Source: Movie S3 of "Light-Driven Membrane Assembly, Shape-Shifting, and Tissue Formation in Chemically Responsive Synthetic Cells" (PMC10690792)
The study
The authors make artificial lipids whose two tails carry azobenzene, a chemical group that switches between a trans and a cis form: 365 nm light favours cis, 470 nm light favours trans. They test how light and added chemicals affect assemblies of these lipids. There are no living cells.

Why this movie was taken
It is part of the characterisation of vesicles made of one pure lipid, compound 2 (AB-C10), formed in situ by reacting an azobenzene aldehyde with decylamine. The vesicles are exposed to alternating 365 nm and 470 nm LED light. Single panel, apparently phase contrast as in the paper's related figure: grey levels reflect refractive index, with no fluorescent marker. The related figure used HEPES-buffered saline, pH 7.5; the movie's own buffer is not stated. Scale bar 10 µm. No clock is visible in the two frames supplied; the frame interval and the times of light switching are not given.

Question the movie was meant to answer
What, if anything, happens to the vesicles when the illumination is switched between the two wavelengths?

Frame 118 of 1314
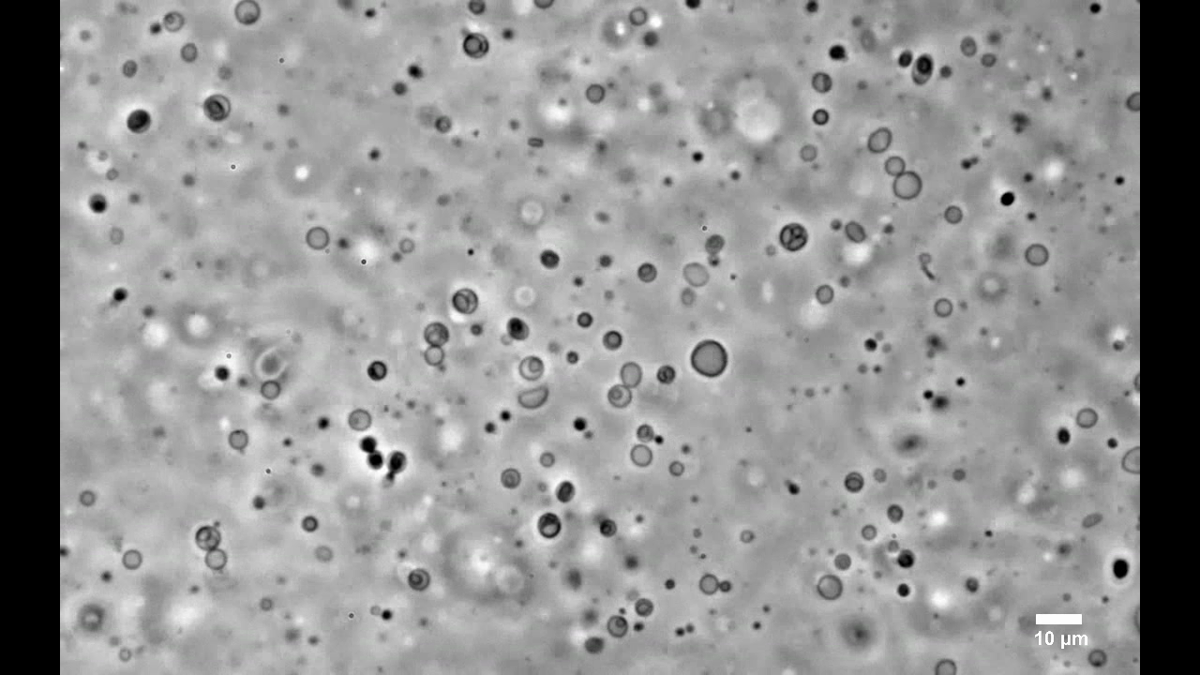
These vesicles are built from one synthetic lipid, AB-C10, assembled in place when decylamine joins an azobenzene aldehyde, presumably through imine bonds. Its amphiphilic molecules close into membranes around water, with an azobenzene in each tail. The straight trans form packs closely; 365 nm light favours the bent, more polar cis form, and 470 nm light drives it back towards trans. In other azobenzene-lipid membranes, cis molecules take up more area, so membranes expand, soften and may bud or change shape, often reversibly. The experiment asks whether switching molecular shape in this way reshapes, disrupts or leaves intact a membrane made entirely of photoswitch.

At this point the lipid has formed a mixed population of closed vesicles, mostly about 2 to 5 µm across, the largest near 8 µm. Many have a thin rim and pale lumen, as expected of one or few bilayers. Others hold smaller vesicles inside, and the dense dark bodies are probably multilamellar vesicles or lipid aggregates. Most are round, but some are oval and one is half-moon shaped, so those have membrane to spare for their volume. Several touch without visibly merging. The light history is unknown, so this cannot be assigned to trans or cis.

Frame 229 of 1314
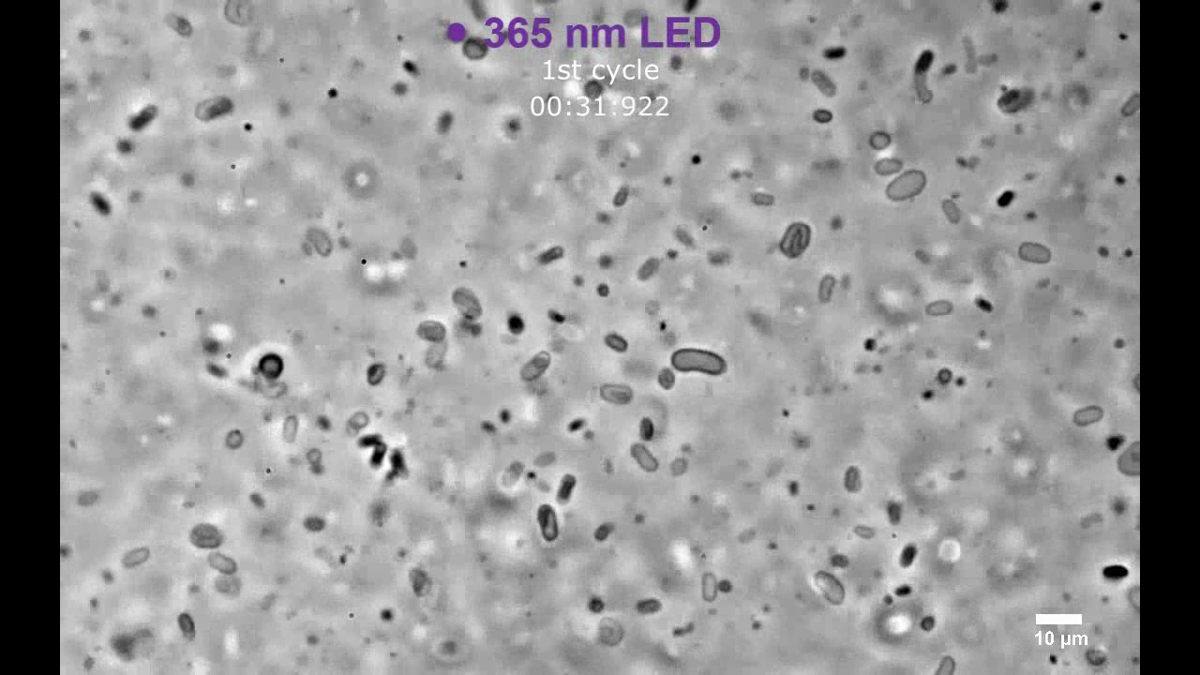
Under 365 nm light, these AB-C10 membranes gain area relative to the volume they enclose, and most vesicles turn from spheres into capsules. Many small ones lengthen over about 10 to 15 s. The largest is still a slight oval at 2.9 s, then snaps into a capsule by 4.9 s, and holds roughly 12.5 by 5 µm to 32 s, bending slightly. The capsules point in many directions, which argues against stretching by flow.

The likely cause is trans-to-cis switching: bulkier cis tails expand the membrane around a volume that trapped solutes probably hold. Mid-sized vesicles fit this directly: as rods they keep their volume and need roughly 5 to 10% more area. The largest does not. Turned about its long axis, its outline would enclose only about 70% of the original volume, so it is either flattened, perhaps 7 µm deep along the viewing axis, or has lost water. Flattening would again need about 10% extra area. A thin-walled neighbour supports flattened forms: between 9 and 25 s it appears by turns as a narrow rod and a broad oval with an inner edge, like a tumbling cup or disc.

Many dense bodies elongate too, so they are probably multilamellar. One sends out its small pale lobe, growing from about 7.5 to 12 µm in total length. No widespread bursting or fusion is visible.

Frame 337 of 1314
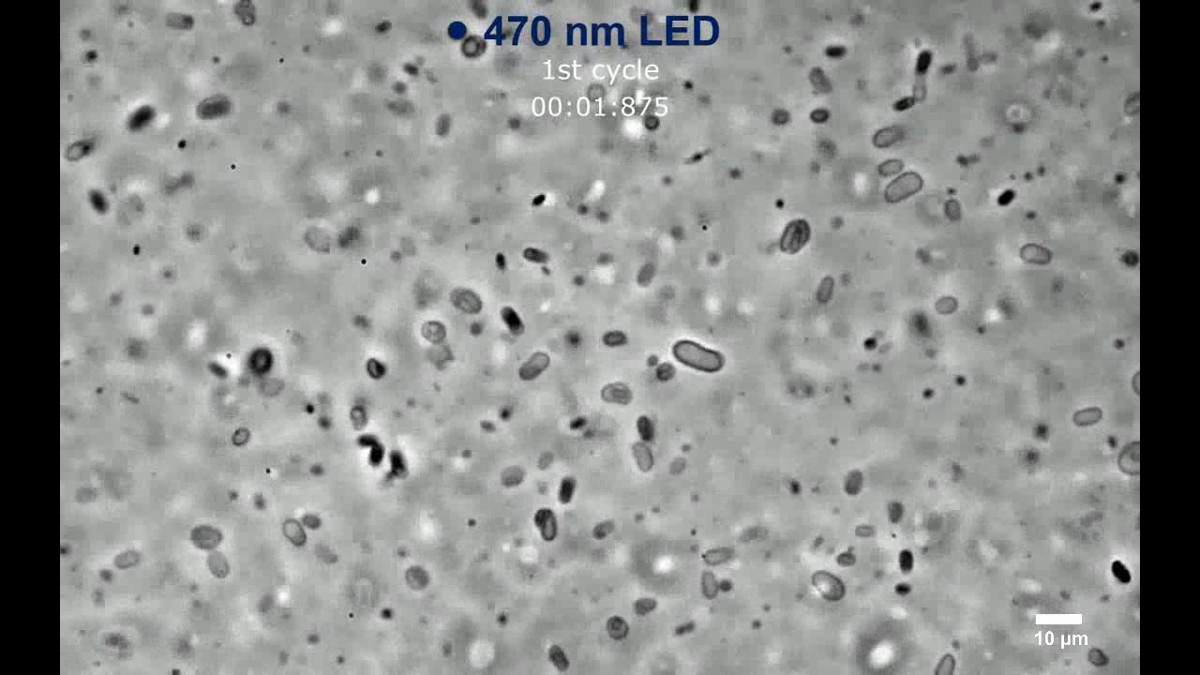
The AB-C10 vesicles hold their capsule shape through the rest of the 365 nm exposure and through about 6 s without an LED label, then begin to shorten within 1.9 s of 470 nm light. If both LEDs were off in the unlabelled interval, the shape does not need continuous 365 nm light, as expected if cis azobenzene reverts slowly in the dark; related azobenzene lipids stay largely cis in a protein-free bilayer over such times (PMC9221121).

The long plateau suggests that the membranes reached a mostly cis balance and kept their excess area. Water usually crosses bilayers quickly, so trapped solutes, rather than slow water entry, probably fix the enclosed volume osmotically. Elongated, gently bending shapes store such surplus membrane at low bending cost.

The first contraction is small. Among thin-walled vesicles that can be followed singly, the typical length-to-width ratio slips from about 1.65 to 1.5, and that of the largest from about 2.35 to 2.15. Tumbling could contribute, but both fall together as the light changes, so blue light has probably begun to restore trans. Most vesicles are still clearly elongated, with the largest near 12 by 5 µm and slightly bent.

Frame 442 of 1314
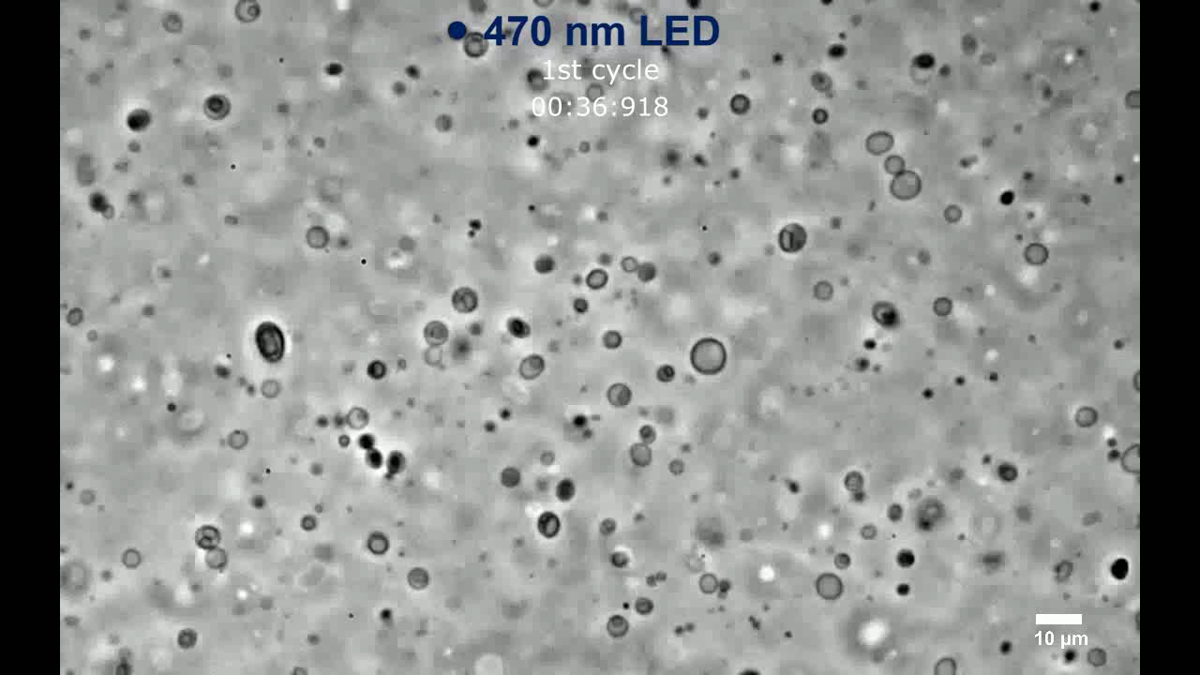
The AB-C10 vesicles give up their excess area under 470 nm light and return to spheres, so the first shape change is largely reversible. Many small vesicles are nearly round by about 19 s. The largest straightens, shortens to an oval by 25 s, is almost round by 31 s and round at 37 s, about 8 µm across, as before 365 nm light. Because so many round up together, tumbling cannot explain it.

Blue light is probably driving cis tails back to trans, so the membrane packs tighter around its contents until a sphere leaves no slack. Recovering the original diameter argues against large permanent leakage or lipid loss, though small changes would be missed.

Rounding looks slower than elongation, but that need not mean slower switching. Near a sphere a tiny surplus already gives a visible oval, so elongation shows early and its loss shows late. Estimated as excess area, the half-times are similar, about 9 s for the gain and 8 s for the loss.

A pale lobe on a dense body, stretched out under 365 nm light, draws back to a short cap. A larger dense vesicle, probably multilamellar, also carries a pale tapering lobe from about 5 s, which turns out of view by 37 s and leaves an oval. Touching vesicles remain separate, with no visible fusion.

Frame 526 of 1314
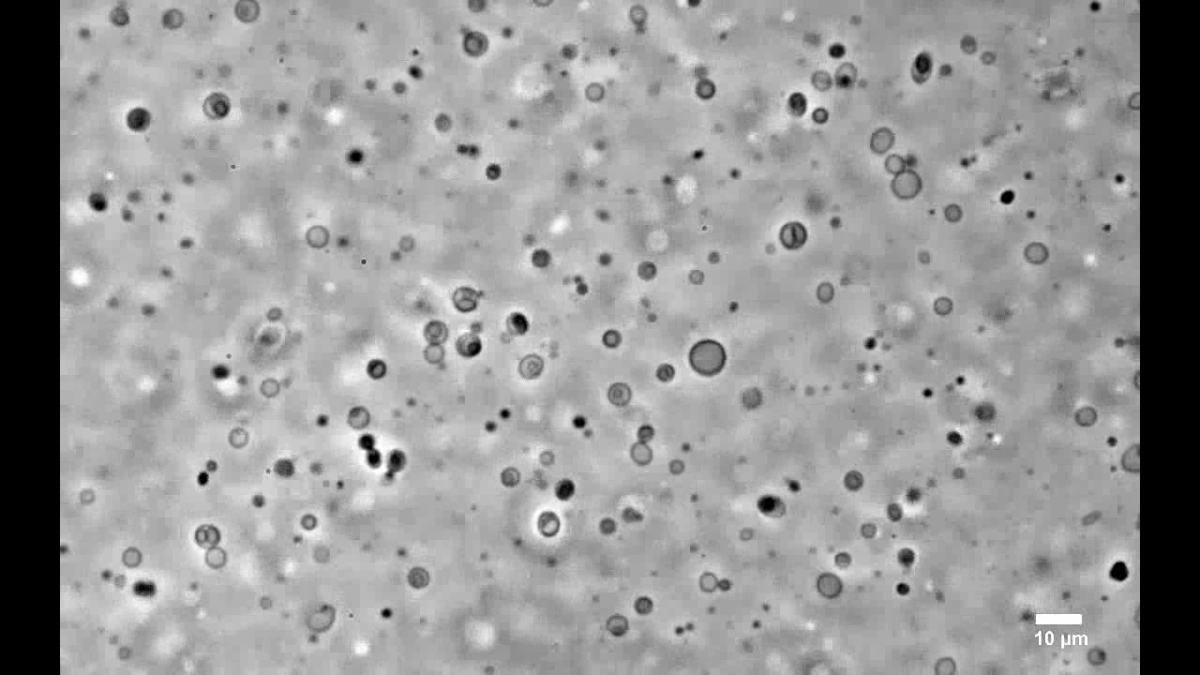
The thin-walled AB-C10 vesicles have essentially finished responding to 470 nm light. They stay round to 60 s, and the largest remains about 8 µm across. They are still round in the current frame, whose LED state is unlabelled, so this looks like a stable, probably trans-rich endpoint, with membrane area again matched to trapped volume.

Dense, probably multilamellar vesicles also settle, but keep lobes. One now holds its pale lobe as a short cap, about 7.5 µm in total length as before the first exposure, so that lobe's extension was reversible. The larger dense oval one never becomes a sphere. Its pale lobe comes back into view by 42 s and stays to 60 s. The same lobe was present early in this exposure, so its return is mainly the vesicle turning, and it is not evidence that contracting layers are squeezing out new membrane.

The recording skips after 60 s and drifting bodies change places across the gap, so the disappearance of the large dense vesicle means drift or defocus and cannot be read as rupture. A thin-walled vesicle carrying a dark inner body is now among the round ones. Touching vesicles still show no clear fusion.

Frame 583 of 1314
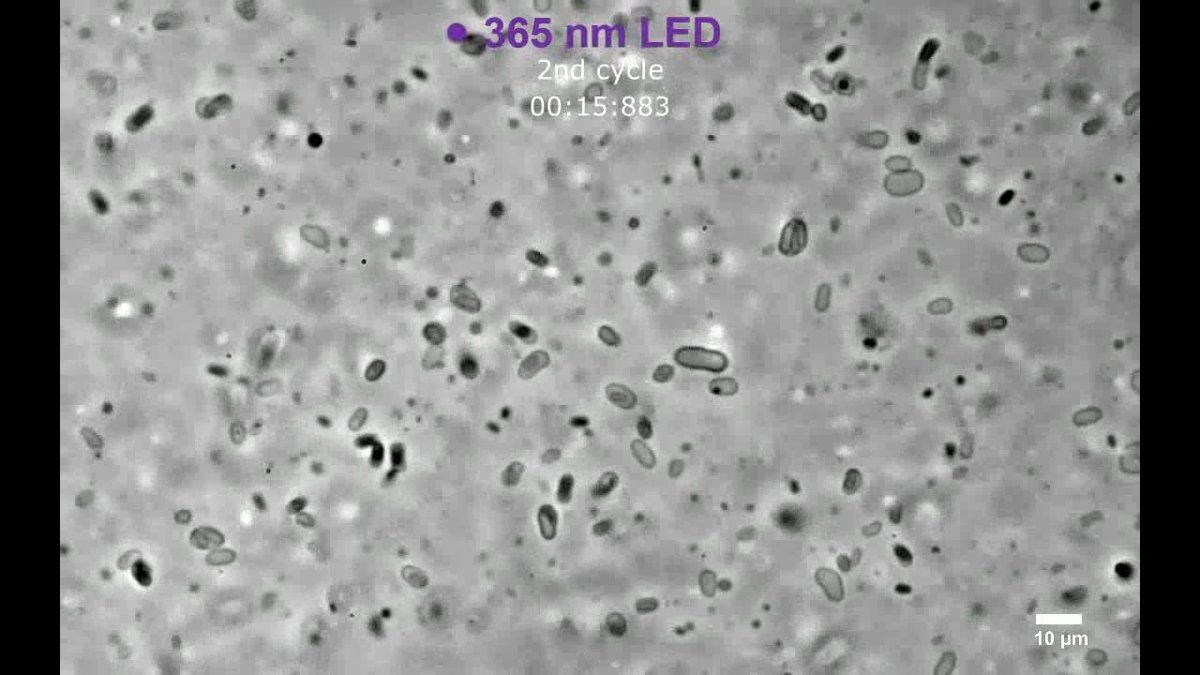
The AB-C10 vesicles repeat their elongation in the second 365 nm exposure, so the first cycle left their ability to respond intact. The largest is slightly oval at 2.9 to 4.9 s, lopsided and bean-like at 6.9 s, and a capsule by 7.9 s. It then approaches about 12.5 by 5 µm, as in the first exposure, which suggests little lasting lipid loss or leakage.

Its shape changes in two steps. While nearly round, its outline gains about 6% in area, just what a slightly stretched sphere of constant volume would show. It then snaps into a capsule whose outline is smaller than a rod of that volume should give. This fits a jump to a flattened form seen from its edge, and the bean may be the passing stage, though brief water loss is not excluded.

Many smaller vesicles are already elongated at 6.9 s, and their excess area is half gained by about 7 s, so the pace is similar across sizes and is probably set by gradual photoswitching.

Vesicles holding inner compartments lengthen with their contents, so the inner membranes probably expand too, or are squeezed by the narrowing outer one. Many dense bodies also lengthen, and one again extends its pale lobe. A few still look round, perhaps end-on or less responsive. Touching pairs elongate side by side without visible fusion.

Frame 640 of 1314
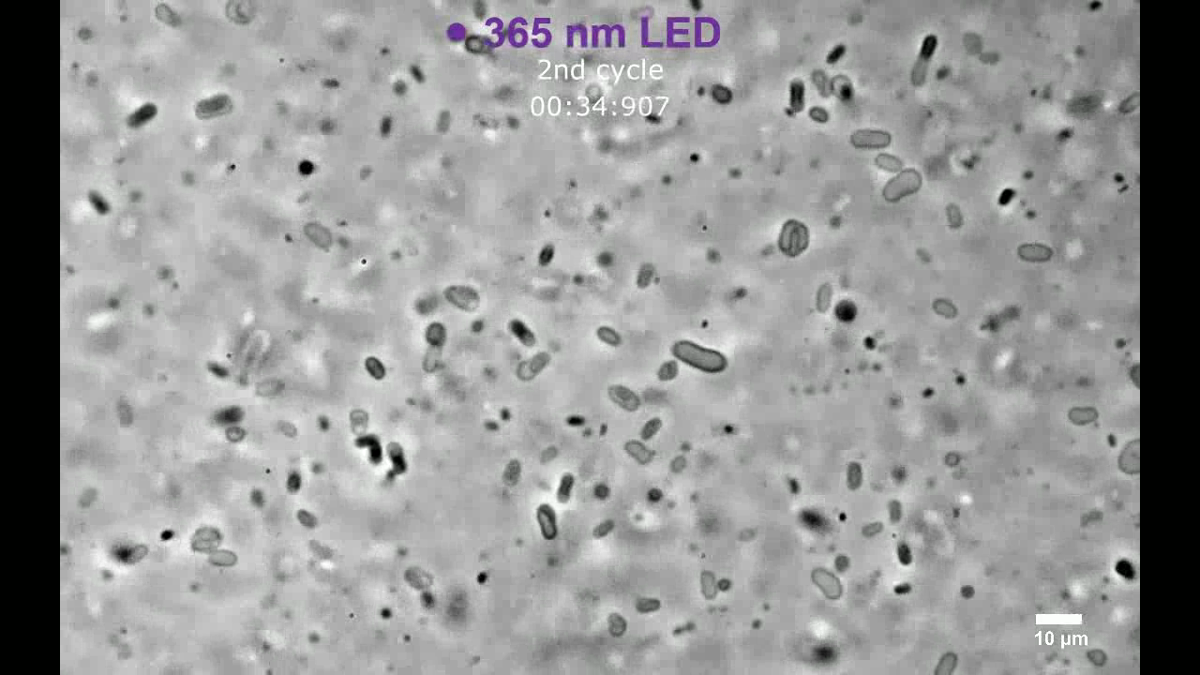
The AB-C10 vesicles stay in their elongated state from 15.9 to 34.9 s of the second 365 nm exposure, so most of the area gain came early and the membranes are probably near a steady, cis-rich balance. The largest remains about 12 by 5 µm, but gradually develops a slight bend and a shallow waist, as it bent late in the first exposure.

Several thin-walled neighbours also become less regular: one turns from an oval into a kidney shape, and others look pear-like or waisted. This suggests floppy membranes with surplus area, perhaps still gaining a little or with slightly unequal leaflets, though rotation changes some outlines. No clear bud separates, and touching vesicles show no clear fusion.

One dense body stays round throughout while nearby rods reorient, which weakens my end-on explanation for it. It is probably a less responsive aggregate or a tightly packed multilamellar vesicle.

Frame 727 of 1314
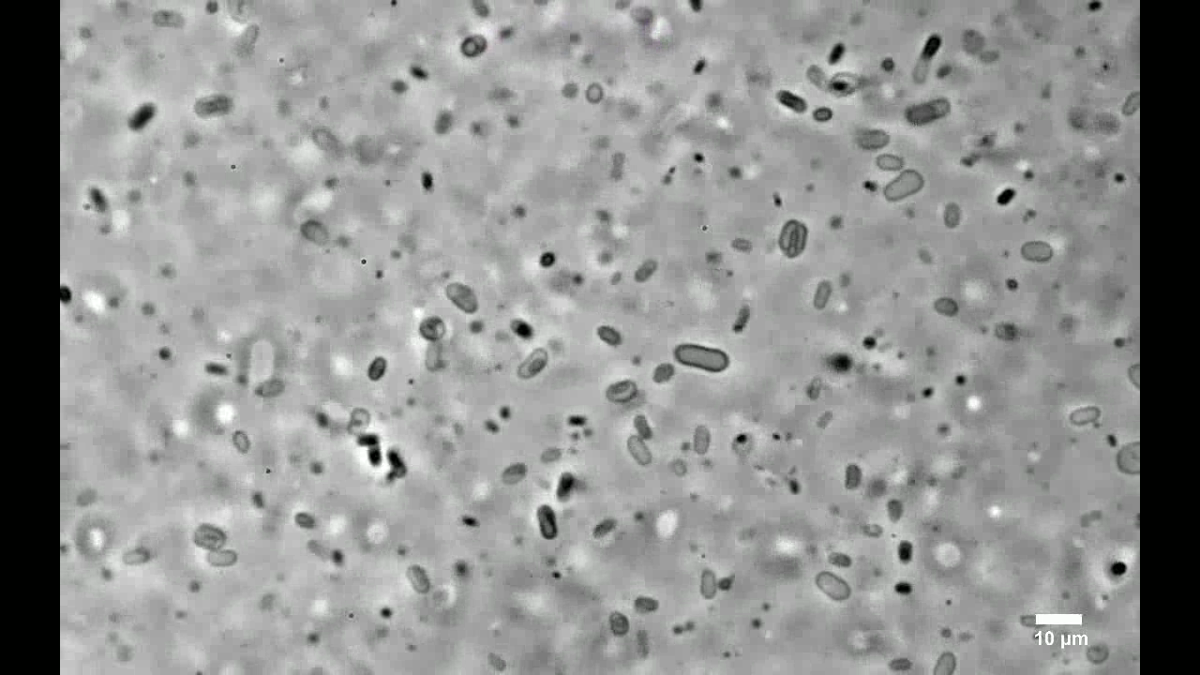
The AB-C10 vesicles keep their excess area through 59 s of the second 365 nm exposure and into the current, unlabelled moment, which supports a steady, probably cis-rich balance. The largest stays about 12 by 5 µm, and vesicles with inner compartments also remain elongated. If both LEDs are now off, the surplus again persists without continuous 365 nm light.

The outlines keep shifting on this plateau. The largest straightens near 49 s, bends slightly again by 59 s and is now a smooth capsule. The kidney-shaped neighbour alternates between oval and indented forms. I would therefore correct my suggestion of a gradually developing bend: thermal bending of floppy membranes, with some rotation, fits better than continued area gain or lasting leaflet imbalance.

Several waisted vesicles now look smoother and slightly plumper. A small loss of excess area is possible, but one moment cannot separate it from fluctuation. No clear budding or fusion is visible.

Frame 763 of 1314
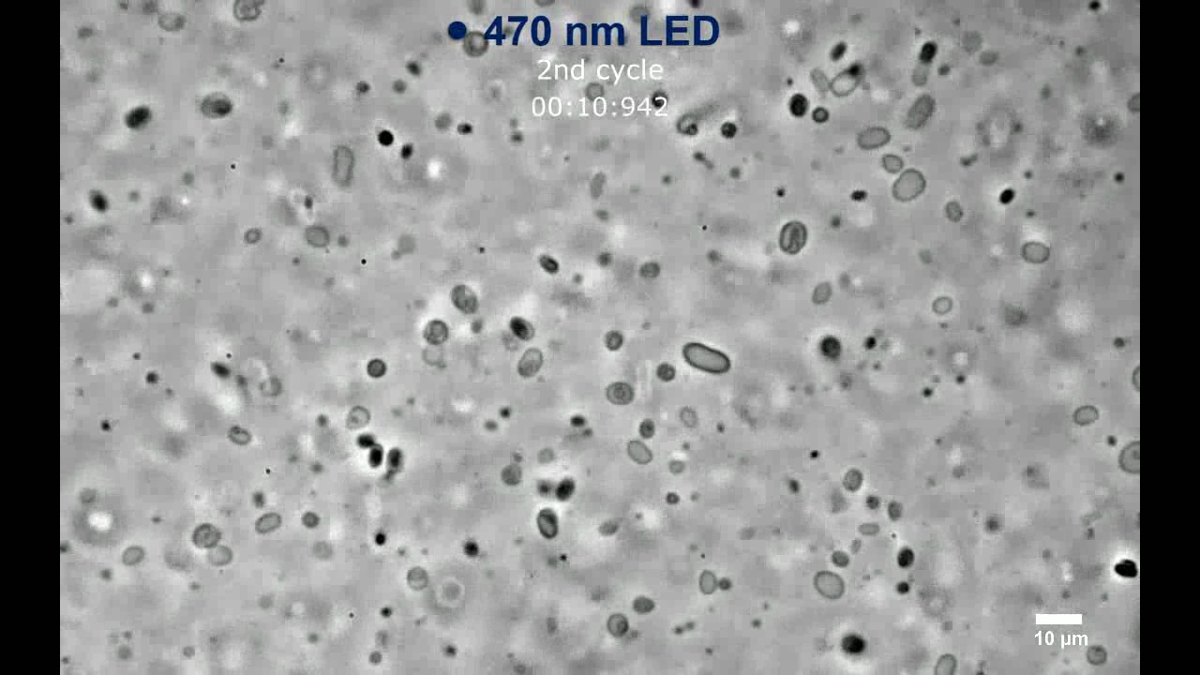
The AB-C10 vesicles are giving up excess area again during the first 11 s of the second 470 nm exposure, so both directions of the response now repeat. They are still capsules at 0.9 s. Many smaller ones are plumper by about 5 s, and several are nearly round by 10.9 s, including one whose inner compartment rounds with it. Blue light is probably returning cis tails to trans, tightening the membrane around a nearly fixed volume.

The largest vesicle lags, shortening only from about 12.5 to 11.5 µm. It is kidney-shaped at 6.9 s but a smooth, thick capsule by 10.9 s, so its membrane still has enough slack to bend. It probably stored more surplus area relative to its volume. The slow pace is probably set by gradual photoswitching rather than by the fluid: vesicles doped with another azobenzene lipid and held in an electric field follow switching within about half a second (PMC10625111).

Dense rods also become stubbier, though some remain oval, and the pale lobe on one dense body is shortening. Touching vesicles show no clear fusion.

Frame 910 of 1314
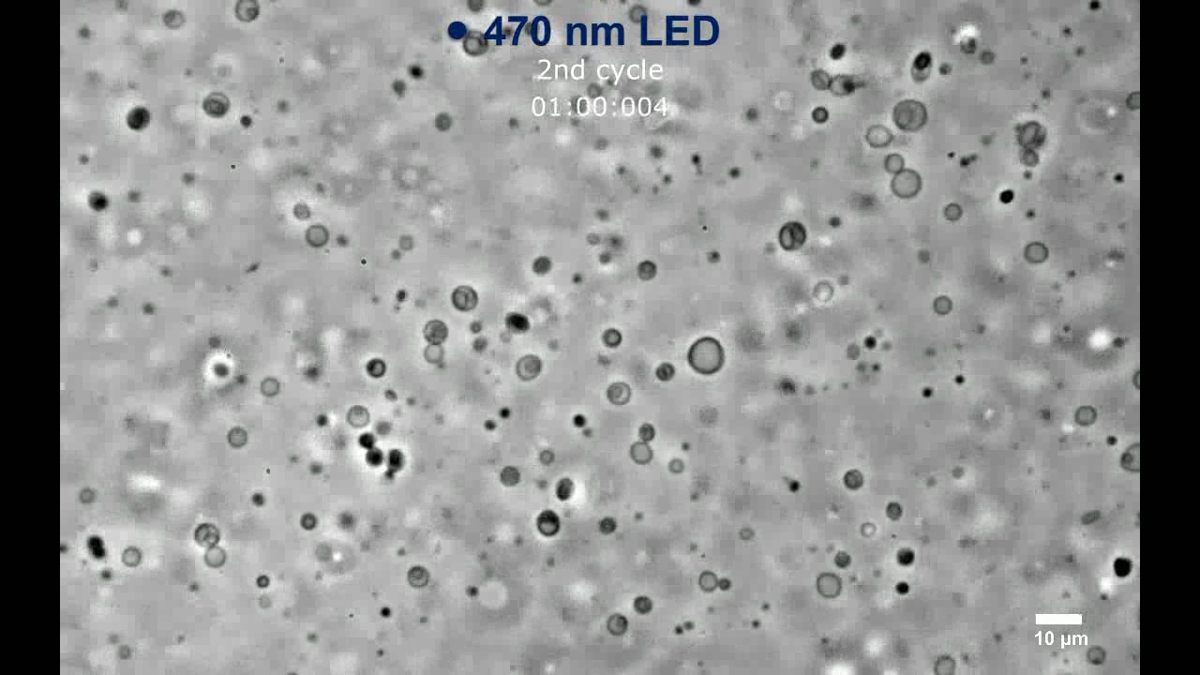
The AB-C10 vesicles complete their second return to a compact state under 470 nm light, so the response runs through two full cycles. Most small thin-walled vesicles finish rounding by about 19 to 27 s. The largest is still a stubby capsule at 27 s, about 10 µm long, but round at 36 s and near 8 µm across, as in the first cycle. It was not a capsule seen end-on, which would look narrower.

That late, seemingly abrupt step need not mean faster switching. Near a sphere, elongation scales roughly with the square root of surplus area, so steady trans recovery removes the last visible elongation quickly. The recovered diameter again argues against large leakage or lipid loss.

A drifting thin-walled vesicle remains elongated at 44 s, so timing varies. Some multilamellar vesicles round with their contents; other dense bodies stay oval, perhaps because stacked layers relax less completely. Touching vesicles remain separate.

